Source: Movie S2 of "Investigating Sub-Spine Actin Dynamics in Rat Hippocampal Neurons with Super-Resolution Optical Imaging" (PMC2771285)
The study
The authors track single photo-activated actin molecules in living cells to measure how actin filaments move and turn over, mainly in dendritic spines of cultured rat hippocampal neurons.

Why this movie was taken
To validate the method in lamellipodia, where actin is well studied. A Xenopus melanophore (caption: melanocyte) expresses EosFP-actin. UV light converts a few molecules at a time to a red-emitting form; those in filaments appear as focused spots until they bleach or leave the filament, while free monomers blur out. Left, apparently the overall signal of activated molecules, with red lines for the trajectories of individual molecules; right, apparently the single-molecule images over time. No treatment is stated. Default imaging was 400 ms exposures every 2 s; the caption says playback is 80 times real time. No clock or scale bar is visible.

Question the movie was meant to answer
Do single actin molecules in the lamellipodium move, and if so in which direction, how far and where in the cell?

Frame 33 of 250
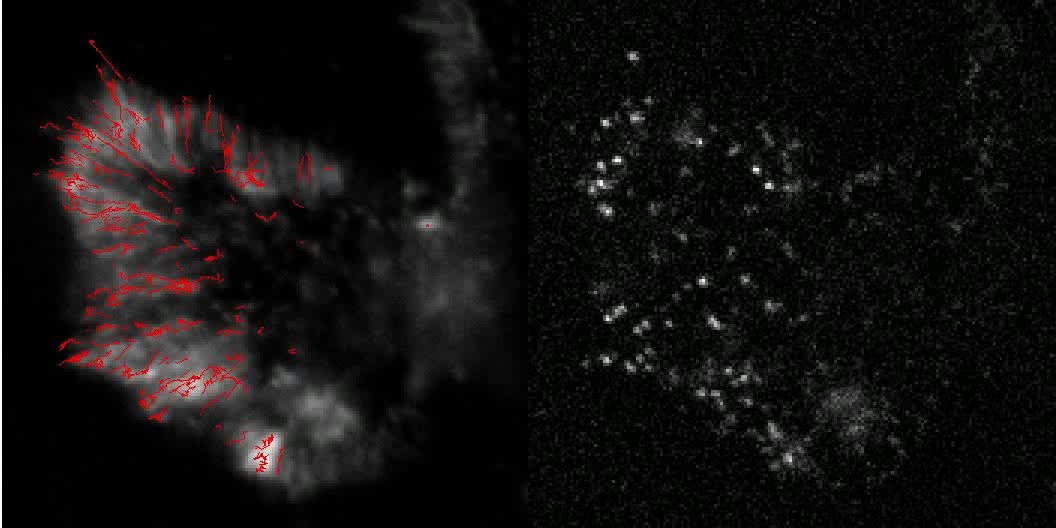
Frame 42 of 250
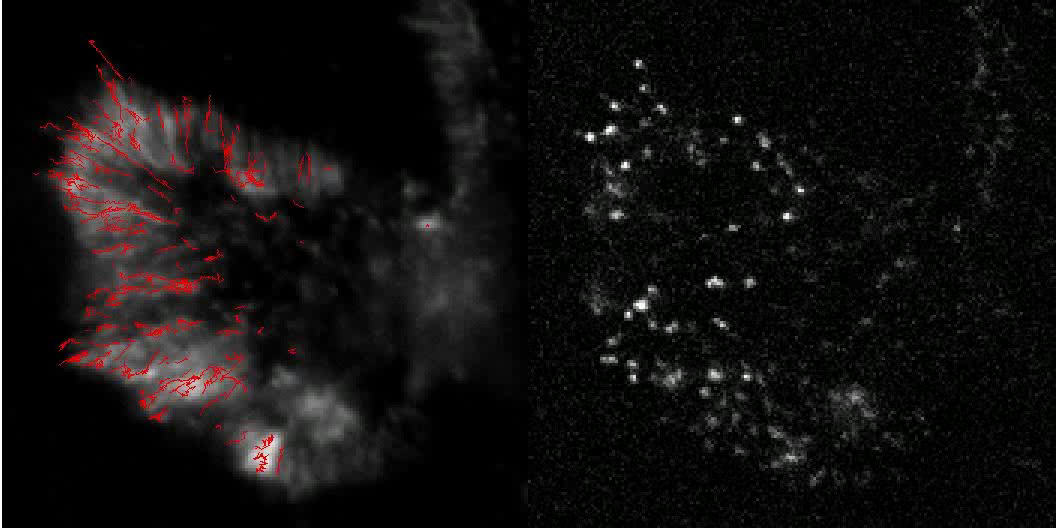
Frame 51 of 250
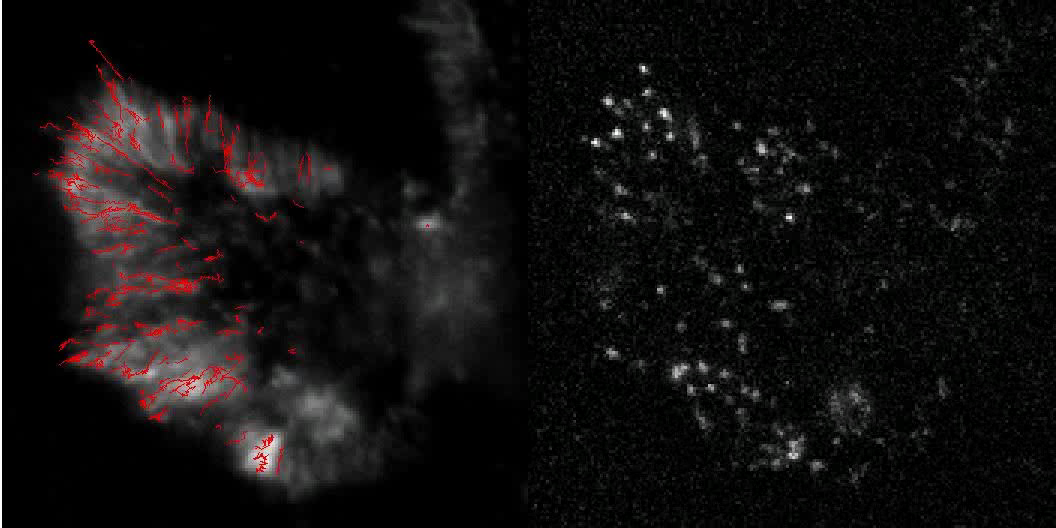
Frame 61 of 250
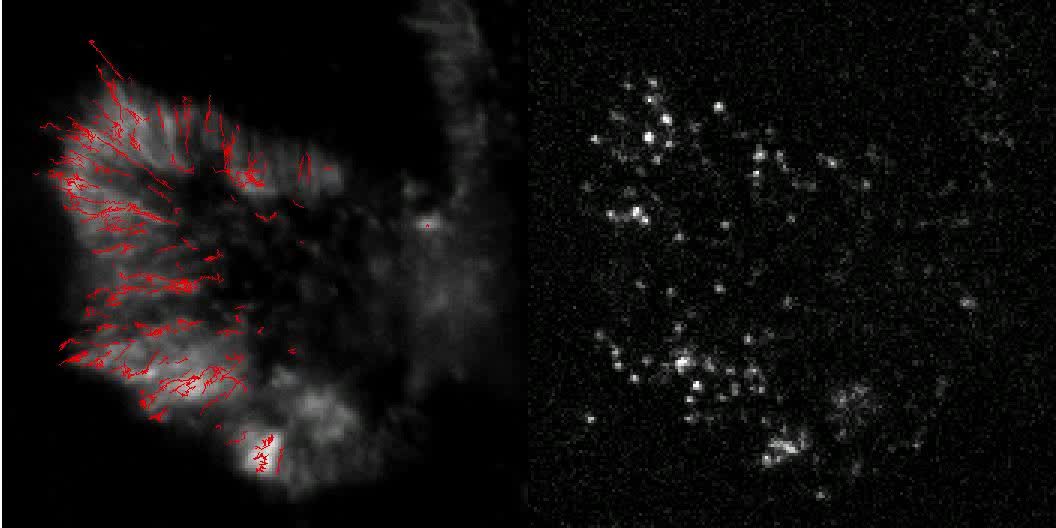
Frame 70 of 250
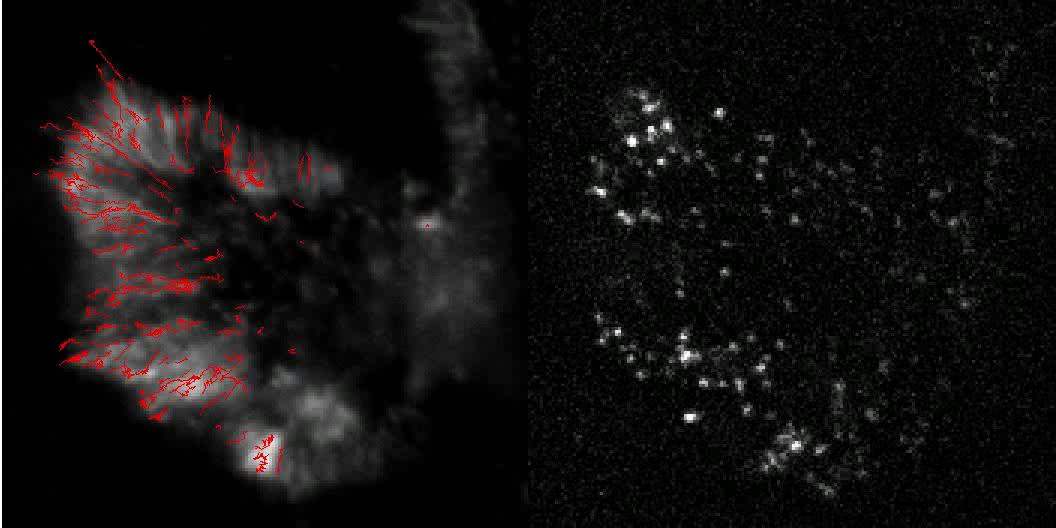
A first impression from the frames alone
The margin loses sharp filament spots but keeps a diffuse haze for minutes before it withdraws. Seen: sharp EosFP-actin spots fill this margin at the start. A diffuse glow with few sharp spots is present there from about frame 33, clearest near frame 57 and still visible at frames 72-93. The sharp spots are nearly gone by about frame 111, then the haze fades and the area is empty by about frame 205. Neighbouring margin keeps sharp spots, so whole-field defocus does not explain it. Known: diffusing monomers blur out in this method. Inference: this edge may hold monomer but not incorporate it, so an assembly failure would precede withdrawal. Alternatively, the edge lifts out of focus as a ruffle before pulling back. Either way, haze could be an early marker of withdrawal.

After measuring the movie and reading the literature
Blurred actin at cell edge before it retreats
In one stretch of one cell's front edge, sharp actin spots disappeared minutes before the edge pulled back, and the remaining blur at times drifted inward like a moving actin network, so a lifted, out-of-focus edge is more likely than a build-up of free actin.

What is untested comes first. Nothing here measures height, membrane or assembly, so lifting of the edge is an inference, and no molecule was caught passing from blurred to sharp (13 births examined). All counts below concern one sector of one cell.

The observation holds. The middle of the left margin starts with 4.5 sharp actin spots per frame, falls to 0.8 by frames 51-60 and to almost none after frame 111, while spot-masked haze stays near its starting level to about frame 60 and then fades. Neighbouring sectors keep their spots in that period, which excludes field-wide bleaching or defocus. The footprint outlasts the spots: rows 230-260 lose front spots by frames 21-30 but retreat clearly only near frame 200. The haze comes in bouts, and part of the sector later regains spots.

The proposed cause, monomer that the edge holds but cannot assemble, is not supported. In frames 40-92 the haze drifts inward at 1.5 px per frame, well above 60 shuffled versions, and does so away from the edge too. Neighbouring filament-bound spots move at 1.0-1.1 px per frame. Simulated monomer haze filling the footprint, retreating or not, and simulated leakage from detected spots all fall below the measured score; moving defocused patches exceed it. At least part of the haze in that period therefore behaves as bound, flowing actin. One fitted patch is 2.5 times wider than a focused spot, as expected for defocus in the epi-fluorescence microscope used.

The evidence against is substantial. Only 2 of 7 separate 25-frame windows show drift beyond chance, so a steady component remains possible. The upper corner, which does not withdraw and keeps sharp spots, shows similar drift; dim bound molecules below threshold could contribute. I put lifting or ruffling at about 65%.

Haze is not an established marker of withdrawal. Sectors that never withdrew carry comparable haze, which largely meets the first reader's own refutation criterion; 21 of 22 hazy, spot-poor bins come from this one sector. What precedes retreat here is loss of sharp spots, in 1 event. Movie S2 is the same recording, and the fibroblast movie shows no counterpart.

The source paper does not describe this margin in its text or in Figs 1, 4, S1 and S2. Backward-folding ruffles linked to poor lamellipodial adhesion are already reviewed. What remains is a modest caution: in single-molecule actin imaging, disappearance of sharp spots need not mean that assembly has stopped.

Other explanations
1. Dim, in-focus or barely defocused bound actin below the detection threshold (about 17%). For: the upper corner shows similar drift beside sharp spots. Against: leakage of detected spots scores max 0.023; one patch is 2.5 times wider than a spot. Undetected dim spots were not simulated. This would still be filament-bound actin.
2. Unincorporated monomer / assembly failure as the main source (about 10%). For: sharp spots absent while signal persists; 4 of 7 windows lack drift, so a steady diffusing component is allowed. Against: footprint-filling haze cannot produce the fr 40-92 score; the paper says monomer is not detected.
3. Slow oligomers or fragments (about 6%). For: proposed in lamellipodia, 0.25 um2/s assumed, about 5 reported (PMC9252579). Against: diffusion gives no directed drift; 0.25 um2/s spreads about 5 um in 24 s.
4. Field-wide defocus, bleaching, spliced frames (<2%). Against: neighbours keep spots; off-cell level steady, no repeats.

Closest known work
Nearest: PMC11507850 (opened, passages), review: linear ruffles fold backward, move centripetally and fade, and are described as a consequence of inefficient lamellipodial adhesion. Same: an edge leaving focus and travelling inward. What is left as new: only that, in single-molecule actin imaging, such an event may appear as loss of sharp spots with retained haze (1 sector, lifting inferred).
PMC4029798 (opened, passages): extended lamellipodia ruffle peripherally and retract when Rac1 activation stops; other cell and imaging.
PMC5539652 (opened, passages): bound molecules form spots, diffusing monomers blur. Supports the first reader's premise; focus loss not treated in passages read.
PMC9252579 (opened, passages): diffuse actin adds to background; oligomers may diffuse; no haze before retraction.
PMC2535565 (abstract only): flow and adhesions.

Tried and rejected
Blurred-to-sharp test on 13 sector births: no clear precursor (pre/post core 0.16 versus 0.22-0.37 elsewhere), so births look like abrupt activations. Haze as marker: 22 haze-rich, spot-poor bins had median edge change +16.5 px in 40 frames versus +2 in 188 others, but 21 of 22 lie in this sector and overlap in time; some (y230-260, fr 111-150) preceded returning spots, and comparable haze occurs in non-withdrawing sectors. Gaussian fit of the fr 36-43 patch locked onto a spot (sigma 1.8) and was discarded; patch width therefore rests on one fit. The first drift windows (40-92, 60-110) overlap and are not independent; redone in 7 separate windows, 2 positive. Other sectors, fr 40-92: lower left null (0.025, null max 0.031); interior only marginal and undirected (0.037, reverse 0.033). Loose-mask correlation redone strictly; late-bout correlation weak (r about 0.1).

